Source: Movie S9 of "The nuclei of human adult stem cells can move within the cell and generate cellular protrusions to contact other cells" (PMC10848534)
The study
The authors culture mesenchymal stem cells from the bone marrow of healthy human donors (passages 3-4), place them in a neural induction medium, and use live imaging and immunostaining to study the shape and position of their nuclei.

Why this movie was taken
It is one of a set following single nuclei over time after induction. Cells were electroporated with histone H2B-eGFP, which labels chromatin and so shows the nucleus in green; not every cell is transfected. Cells were kept 2 days in serum-free medium, then given retinoic acid and dibutyryl cAMP. Single panel, green fluorescence only, so cell outlines are not shown. Widefield microscope, 40X objective, one image every 10 min, within the first 70 h after induction medium was added; the exact start and end are not given. No clock or scale bar is visible in the two frames checked. A white arrow in the first frame points towards the central nucleus; its meaning is not explained.

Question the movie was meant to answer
What, if anything, happens to the shape and position of the nucleus over time in induction medium?

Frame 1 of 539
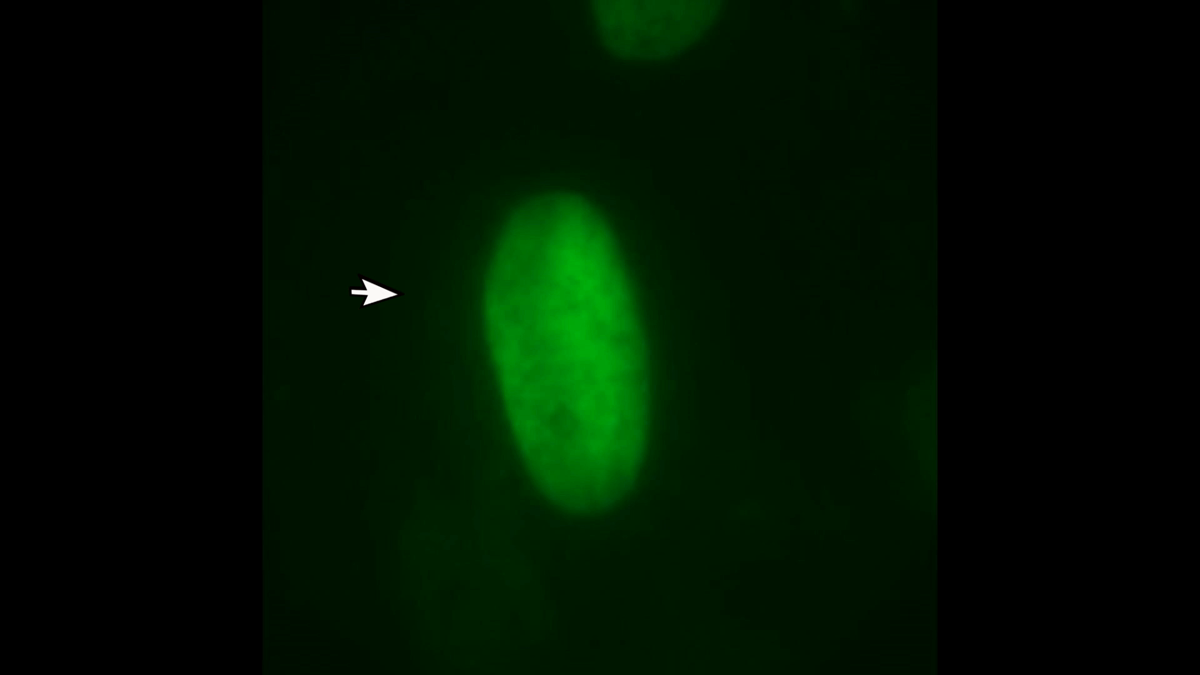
The central mesenchymal stem cell holds its nucleus in interphase: H2B-eGFP, built into nucleosomes, fills a smooth ellipse about twice as long as wide, with finely mottled chromatin and no condensed chromosomes or fragments. A small H2B-poor patch toward one end is probably a nucleolus, where ribosomal genes are transcribed and chromatin is sparse. One side is brighter along the long axis, which may mean a thicker nucleus or denser chromatin there; widefield light cannot separate these.

In spread, adherent cells generally, actin cables press the nucleus flat and elongate it along the cell axis, microtubule motors and LINC complexes pull on it, and lamins A/C and chromatin resist. The smooth outline here fits a nucleus under balanced load, but the cytoskeleton and cell edge are unlabelled, so I cannot tell whether it sits centrally in its cell. A neighbouring nucleus, partly in view, is dimmer, probably because it took up or expresses less plasmid.

The experiment asks whether retinoic acid and dibutyryl cAMP, which raises cAMP signalling and in many cells relaxes actomyosin tension, disturb this balance, so that the nucleus changes shape or moves. This frame is the baseline for that comparison, though its exact time after induction is unknown.

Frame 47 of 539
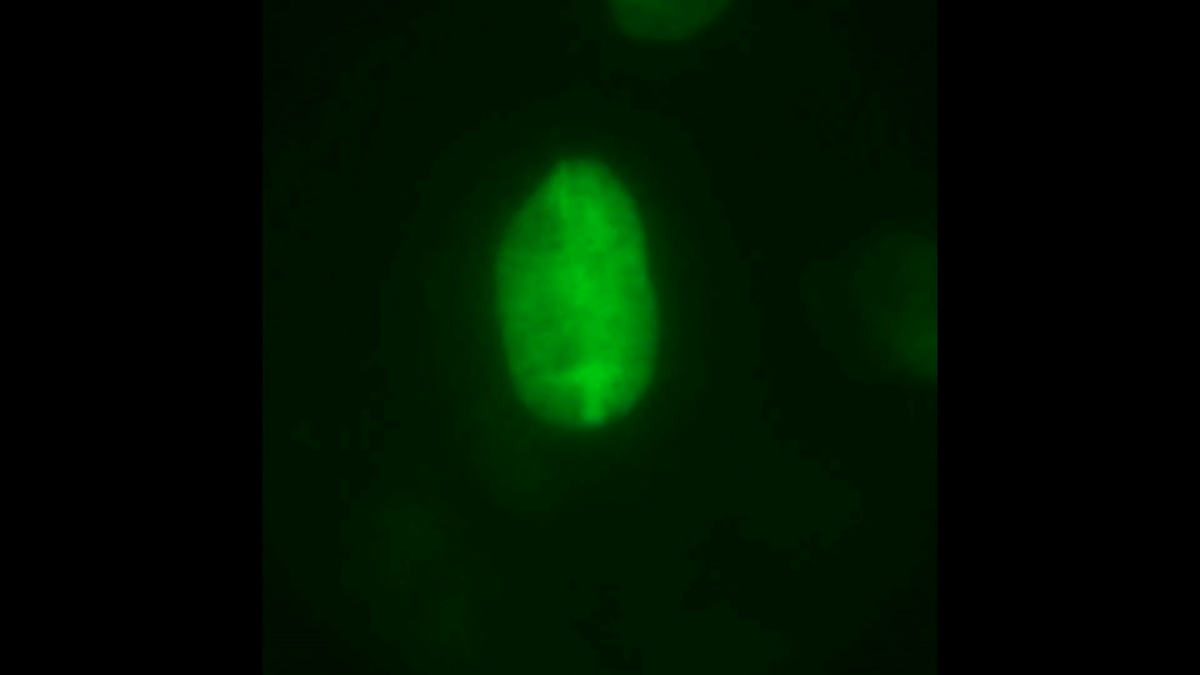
The nucleus is shortening and its envelope seems to be creasing, probably because the forces that held it flat and stretched are weakening. Its shape holds at first, then the end nearer the putative nucleolus retreats at a growing rate, taking the nucleus from about 2.0 to 1.7 times as long as wide with no change in width. At one new image per 10 min, this takes about an hour.

As shortening starts, a thin H2B-rich line forms lengthwise at that retreating end. It thickens and gains a crosswise arm, and a second streak appears at the opposite, now angular end. These are probably folds: in fibroblasts, the lamina is smooth when the cell is spread and wrinkled when it is rounded, because its area exceeds what the nuclear volume needs (PMC10308086), so a nucleus losing stretch would buckle and pile up chromatin. Cytoskeletal cables or a centrosome indenting the nucleus could also do this. Brighter H2B fits a thicker nucleus or tighter chromatin.

Chromatin stays mottled, without visible chromosomes, arguing against mitotic entry. Neighbouring nuclei also shift, so drift may explain some displacement, but not the shortening.

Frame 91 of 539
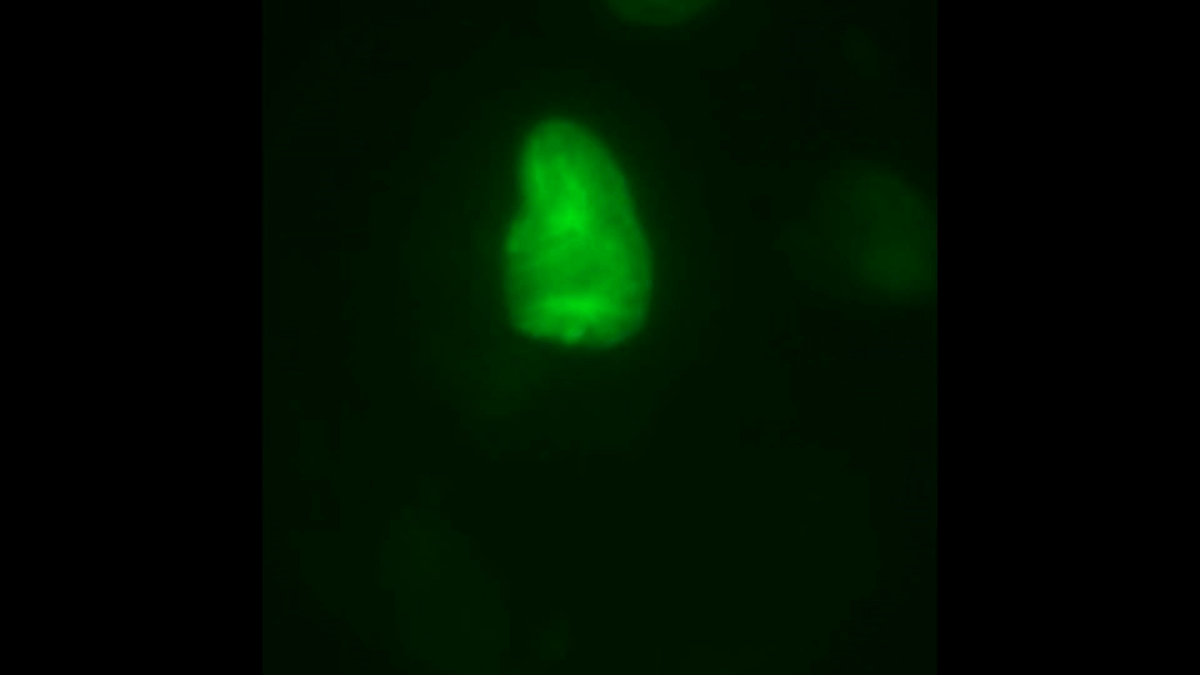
The nucleus is now being remodelled as well as shortened: in about an hour it loses about a quarter of its projected area, becomes pear-shaped and moves toward its narrowing end. Because width falls along with length, lost lengthwise stretch alone is not enough. The nucleus is probably becoming taller as the cell flattens it less, losing volume, or being squeezed from the side. In mesenchymal stem cells, nuclear projected area falls with cell spread area (PMC4177564), so a cell that is rounding up would explain this well.

The flank beside the narrow end first flattens, then late in the interval caves into a notch that sets off a lobe, where H2B-rich streaks converge at the waist. Actin cables or a microtubule bundle could be indenting it there. At the opposite end, which turns blunt, the lengthwise fold shortens to a spot while the crosswise one widens into a band, as expected if the envelope buckles under end-on compression.

A very faint body just behind the blunt end follows it. It is probably cytoplasm of the same cell, drawn in with the nucleus, though it could belong to an unlabelled neighbour. Neighbouring nuclei move by different amounts, one slightly the opposite way, so uniform drift cannot explain all the displacement. The chromatin stays in one piece and uncondensed.

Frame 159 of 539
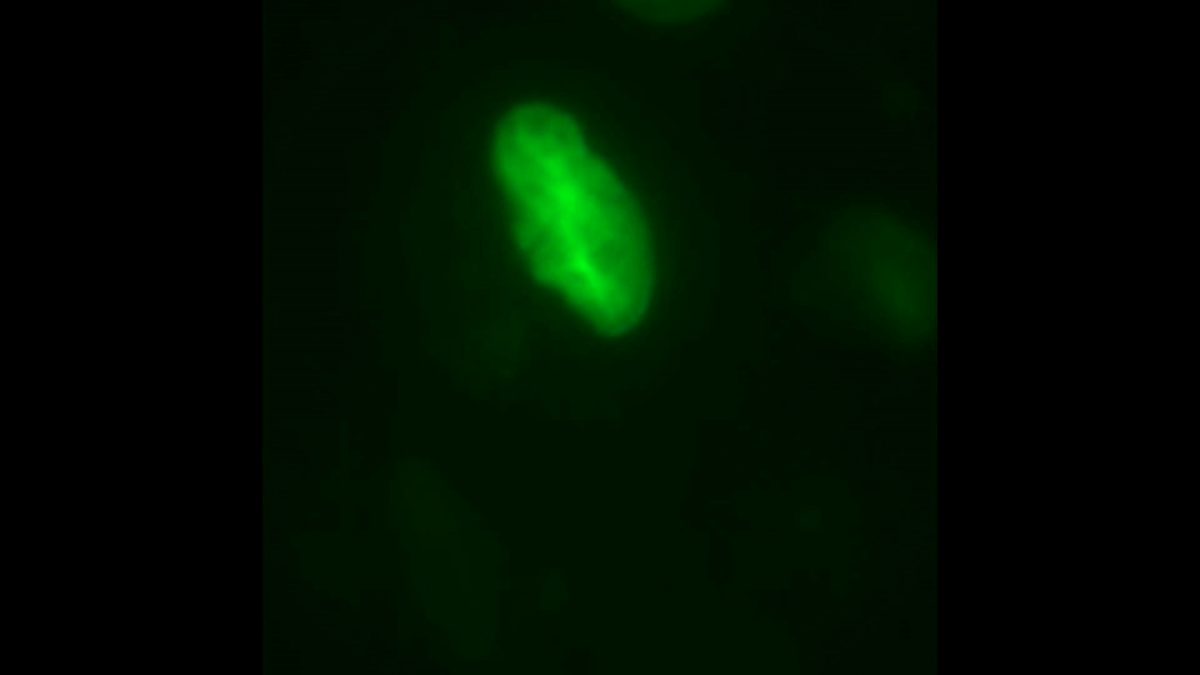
The nucleus is lengthening again, but as a narrower, more folded body rather than by returning to its starting shape. Over about 1.5 h it goes from about 1.6 to 2.0 times as long as wide, mostly by losing width, and its projected area falls slightly further. Its long axis tilts by about 20 degrees, yet its centre shifts by only about a tenth of its length, so this phase is reshaping more than travel.

The blunt end changes unevenly: one corner draws in, mostly in the second half, while the other becomes the new rounded tip. The crosswise H2B-rich band swings with it and joins the waist streak in a lengthwise ridge. Folds tend to form across the direction of compression, so squeezing is now probably mainly from the sides, perhaps by actin cables or a narrowing cell. The nucleus rolling to show a thinner profile could look similar.

The flank facing the faint body of the last note becomes finely serrated early on, like a puckered envelope, then smooths as the ridge forms. The old notch opens out as a shallow one appears on the opposite flank, so indentation is reversible and shifting. The chromatin remains uncondensed and in one piece.

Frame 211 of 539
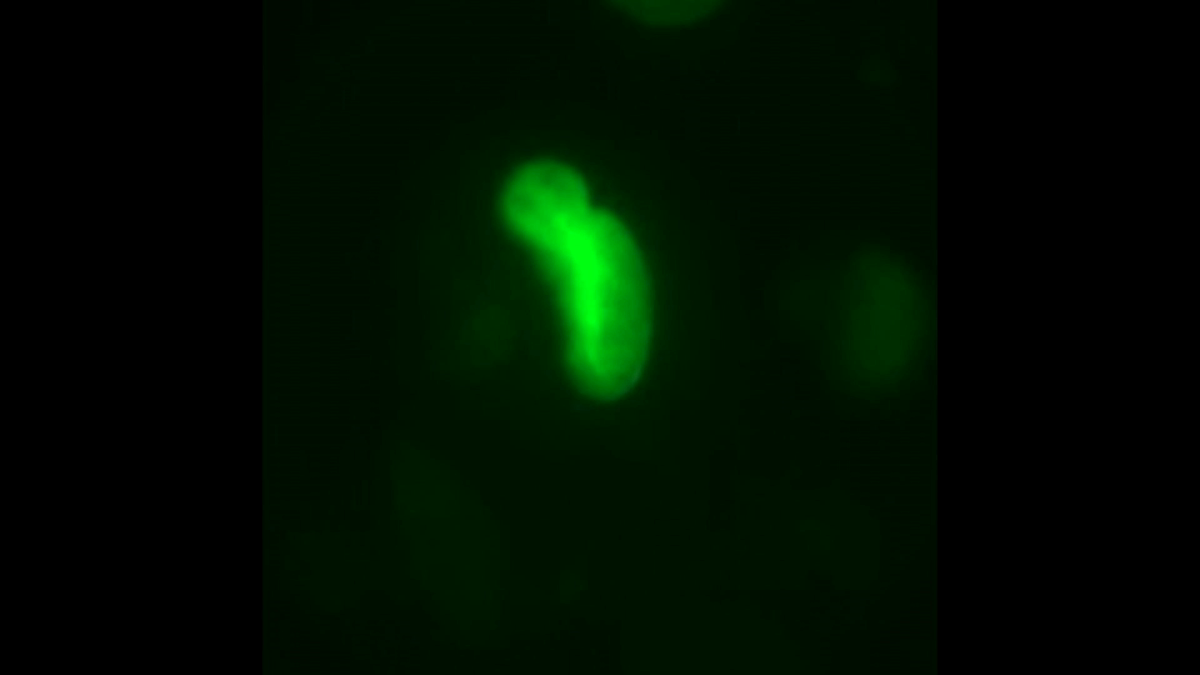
The nucleus is now folding and bending into a two-part body, probably because the squeeze from its sides has become uneven along its length. The shallow notch of the last note persists and deepens steadily, setting off a round lobe at one end. The opposite flank first loses its corner, then straightens and, most clearly late on, caves in, so the longer part curves. Length along the curve changes little while the body narrows by about a fifth.

The H2B-rich ridge thickens and brightens, especially at the end, and runs from near the notch along the concave side. This fits one deep crease stacking chromatin in depth; rolling onto its side could contribute. The faint body now lies in the hollow, so the nucleus may be wrapping around the contents of a rounding cell, although an actin or microtubule bundle could also press there. The wide bridge and uncondensed chromatin show lobulation, not division or fragmentation.

The nucleus also travels toward its unlobed end, fastest late, while the faint body barely moves. If that body is its own cytoplasm, the nucleus is moving within its cell rather than being carried. One neighbour moves similarly but others do not, so uniform drift is unlikely.

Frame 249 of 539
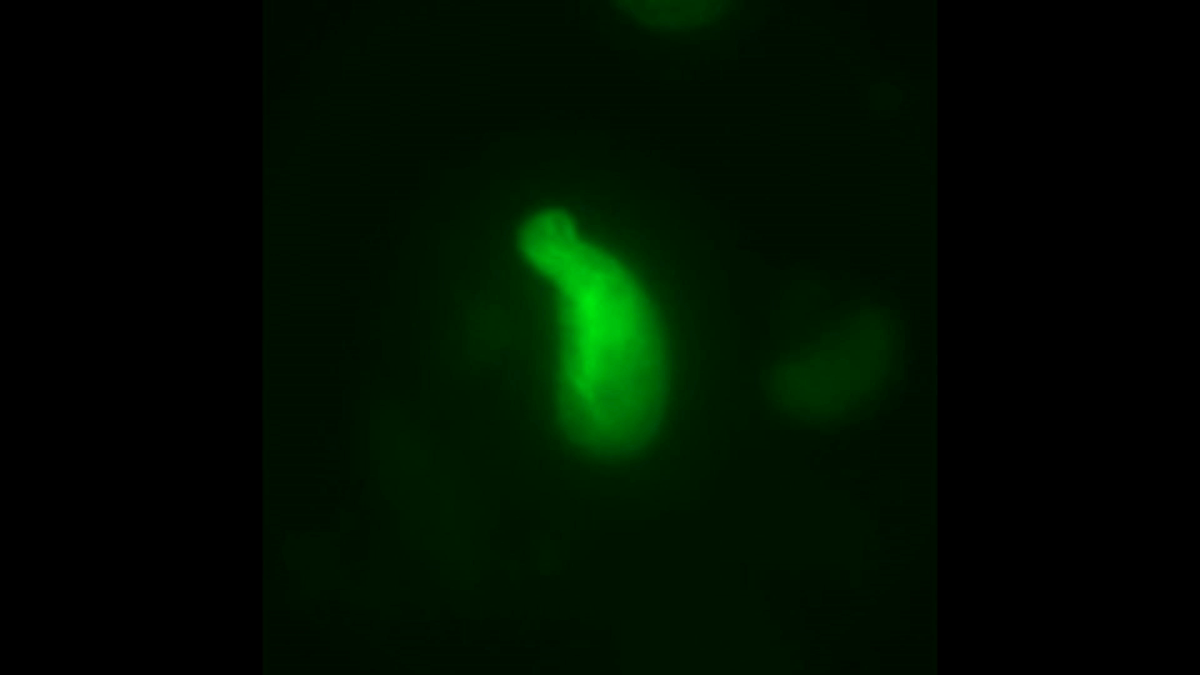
The nucleus is emptying its round lobe into the longer part, so the two-part shape becomes uneven. The lobe loses about a third of its projected area before the last step and shrinks further in it. The neck also narrows, the main body widens by about a sixth, mostly in that last step, and total length barely changes. The lobed end's share of the nuclear H2B signal falls from about 22% to 17%, so chromatin is probably passing through the neck, as the body is pressed less from its sides or the lobe is squeezed. A lobe tilting out of the focal plane would also look smaller, but should look brighter for its size, which it does not.

The H2B-rich ridge dims and thins as the body broadens, and the hollow flank fills out, supporting the earlier reading of a crease, now partly unfolding. Softer focus at the end may add to the dimming and apparent width.

The nucleus keeps moving toward its wider end, in steps, past the nearly still faint body. A dimmer neighbour's nucleus, curved around a faint body of its own, swings from one side of it to another, which suggests that nuclei here move around within their cells. Chromatin stays continuous and uncondensed: the lobe is being absorbed or squeezed, not separated.

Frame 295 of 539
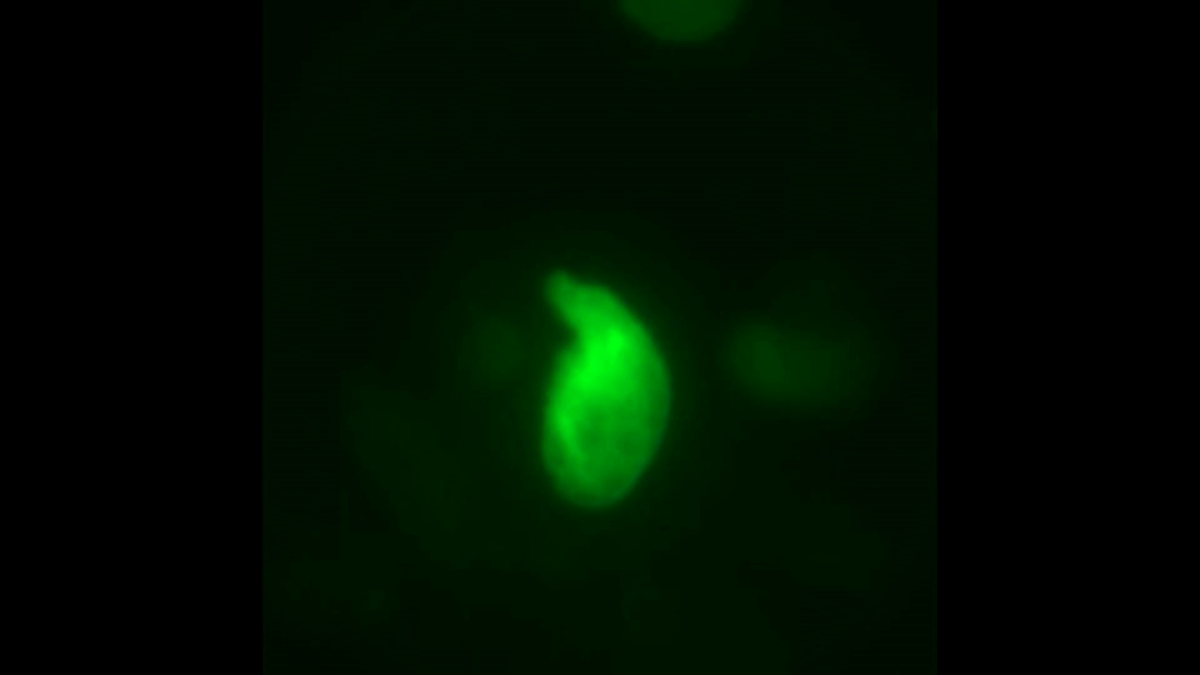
The nucleus has drawn most of its round lobe into the main body, leaving a narrow, beak-like tail. The lobe shrinks fastest early, then tapers slowly, while the body widens by a little under a tenth and projected area falls only slightly. The tail end's share of H2B signal drops early to about 14% and then holds. This supports chromatin and nucleoplasm passing into the body, though tilt of the lobe could still contribute. No fragment is left behind.

The nucleus keeps moving toward its wide end, quickly at first and then slowing, with the beak trailing, while the faint body opposite the hollow stays almost in place. Forward pulling through LINC complexes, or actomyosin squeezing the rear, would fit. The hollow beside the beak sharpens as the flank beyond it bulges, so something still presses or holds it there, perhaps a cytoskeletal bundle or the cell contents that the faint body may mark.

H2B signal stays strongest at this bend, where the nucleus is probably thickest. A thin crease reappears in sharper focus along the same flank, so the earlier dimming was partly focus and unfolding is incomplete. Small H2B-poor patches, possibly nucleoli, show late in uncondensed chromatin.

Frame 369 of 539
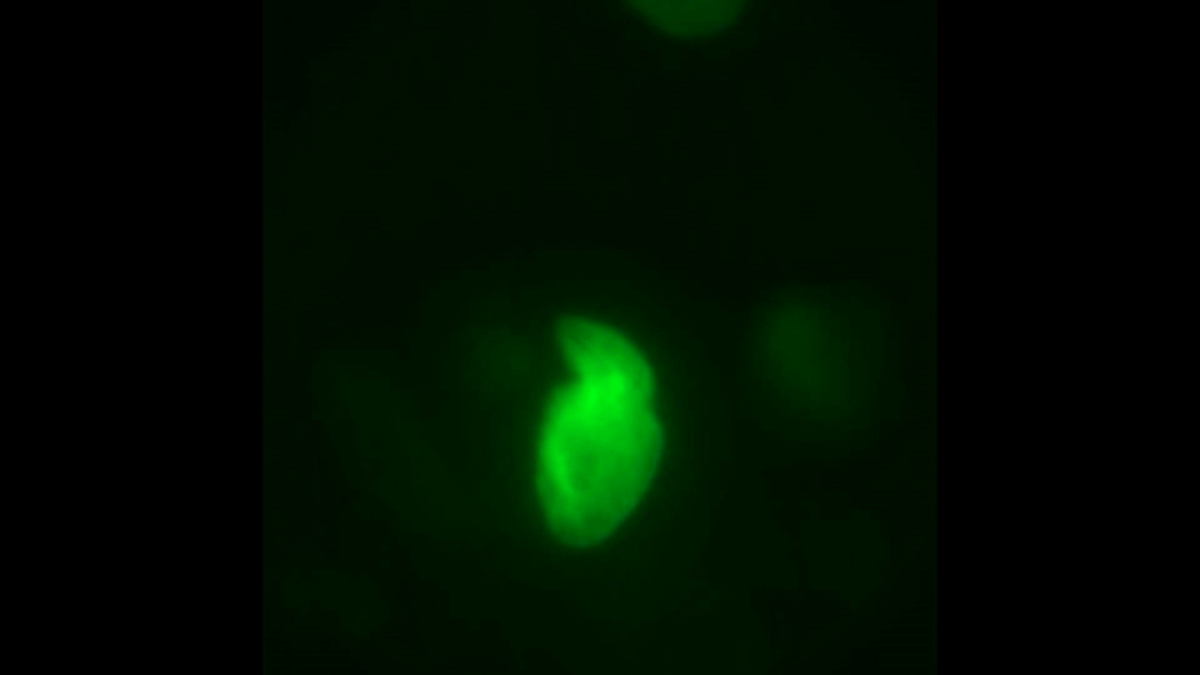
The nucleus stops absorbing its tail and instead reorganises it: the narrow beak shortens and broadens into a wide, pointed hook, mostly in the first half, while the main body keeps nearly the same width. Squeezing at this end has probably eased, letting chromatin and envelope spread back out, though a turn of the hook could also broaden it.

The hollow beside the hook persists, with the faint body still next to it. A second notch appears on the opposite flank only in the last of the ten new images, giving the nucleus a waist. An actomyosin band or paired cytoskeletal bundles could be pinching it there, but local buckling is also possible. H2B stays brightest at this waist, and the flank crease persists, so the envelope remains folded.

The nucleus advances toward its wide end, pauses as it shortens slightly, then advances again as the waist appears and length recovers. The neighbour beyond its hooked end barely moves, arguing against drift. Chromatin remains continuous and uncondensed, so the waist is not evidence of division.

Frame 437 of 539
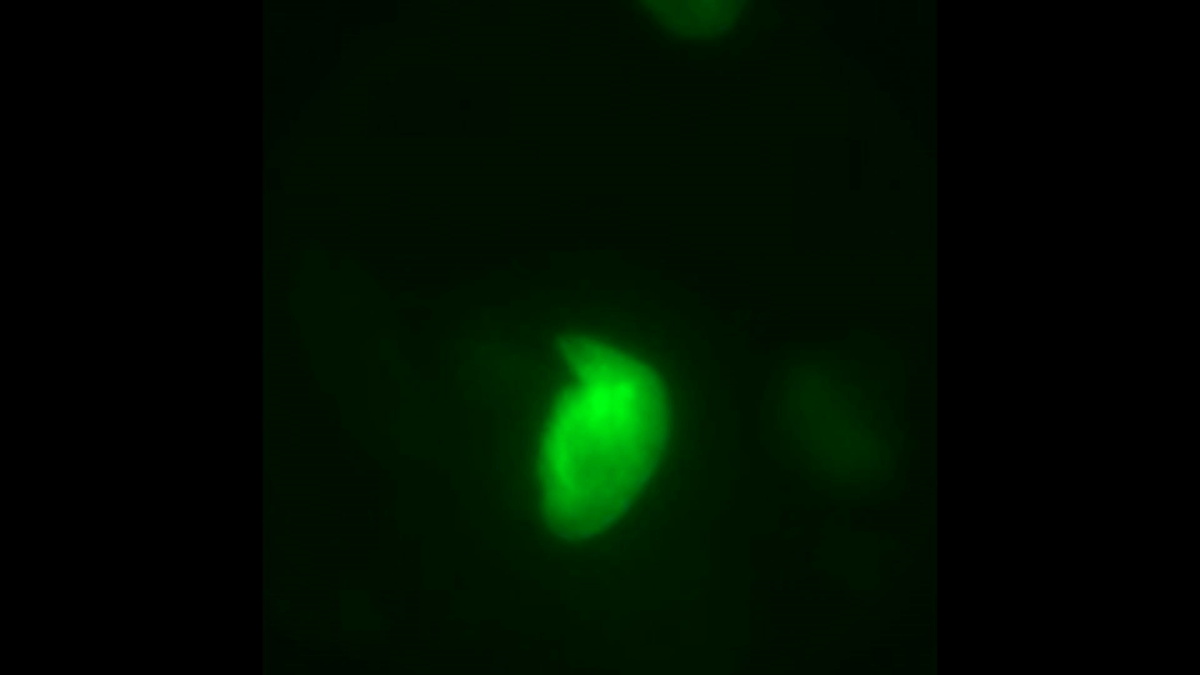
The nucleus is compacting again, mainly by drawing its hook toward the main body. The nucleus becomes about a tenth shorter, most sharply late on, while its centre stays nearly in place, so the travel of earlier intervals has largely paused. Chromatin and envelope are probably being taken back into the body, whose width changes little overall, but the hook tilting out of focus could also shorten it.

The waist of the last note is transient but recurs: the notch on the outer flank fills out by the next image, the flank flattens midway, a notch forms again for a single image, and then the flank bulges. A stable actomyosin ring is therefore unlikely; repeated brief pushes or envelope buckling fit better. The hollow beside the hook, in contrast, lasts throughout, with H2B strongest next to it and the flank crease still present. This points to a lasting fold or a held indentation there, perhaps by a cytoskeletal bundle or by the cell contents that the faint body beside it may mark.

The neighbour on the bulging side travels much farther than this nucleus, so they move independently. Chromatin remains continuous and uncondensed.

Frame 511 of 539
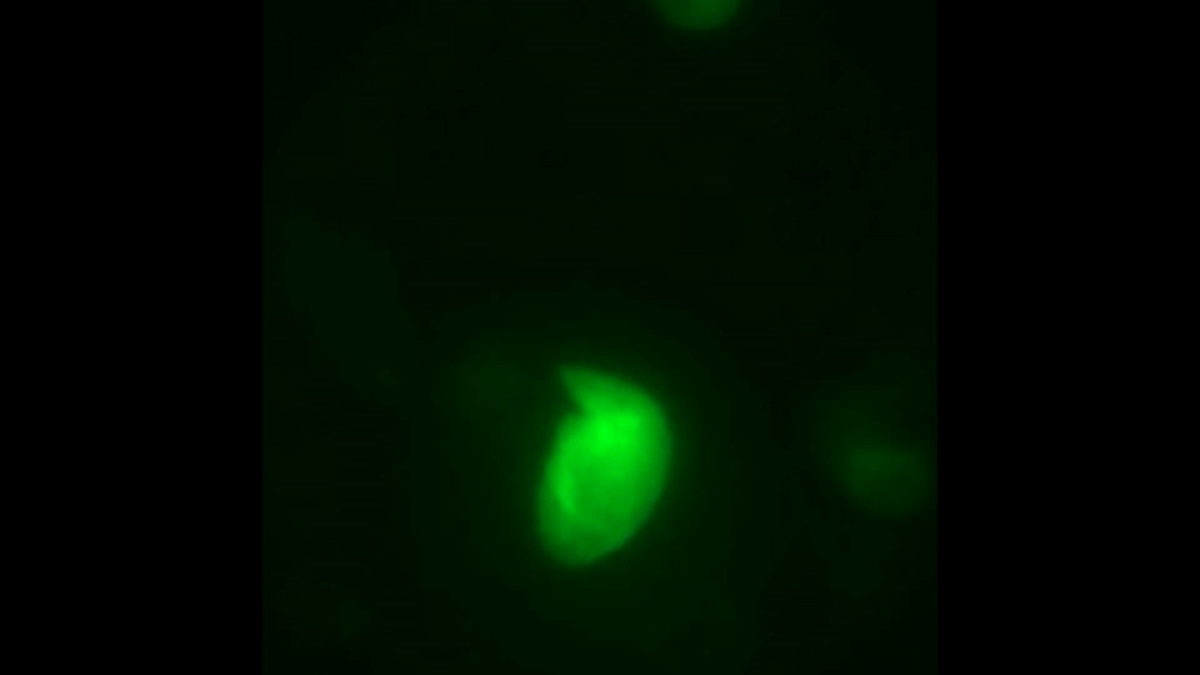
The nucleus has settled into its hooked shape and is moving as a unit: after a brief pause it advances in small steps toward its wide end by roughly a seventh of its length over about 1.7 h, with both ends shifting together and overall length and width nearly constant. The compaction of the last note has therefore nearly stopped, and the pause in travel was temporary. The neighbour beyond the hook edges the opposite way, so this is not stage drift. The faint body beside the hollow shifts the same way by somewhat less, so the cell may be carrying its nucleus along.

The hollow and the flank crease travel with the nucleus, which weakens the idea of a fixed obstacle pressing from outside. A lasting fold in the lamina, or a cytoskeletal bundle, centrosome or rounded cytoplasm moving with the nucleus, fits better. Elsewhere the envelope still yields: the outer flank flattens and becomes angular, then rounds again, and small dents at the wide end come and go, probably from brief local forces.

The neighbour on the bulging side is remodelled too: its nucleus contracts into a smaller, brighter cap at one side of a faint body. Chromatin stays uncondensed and in one piece.

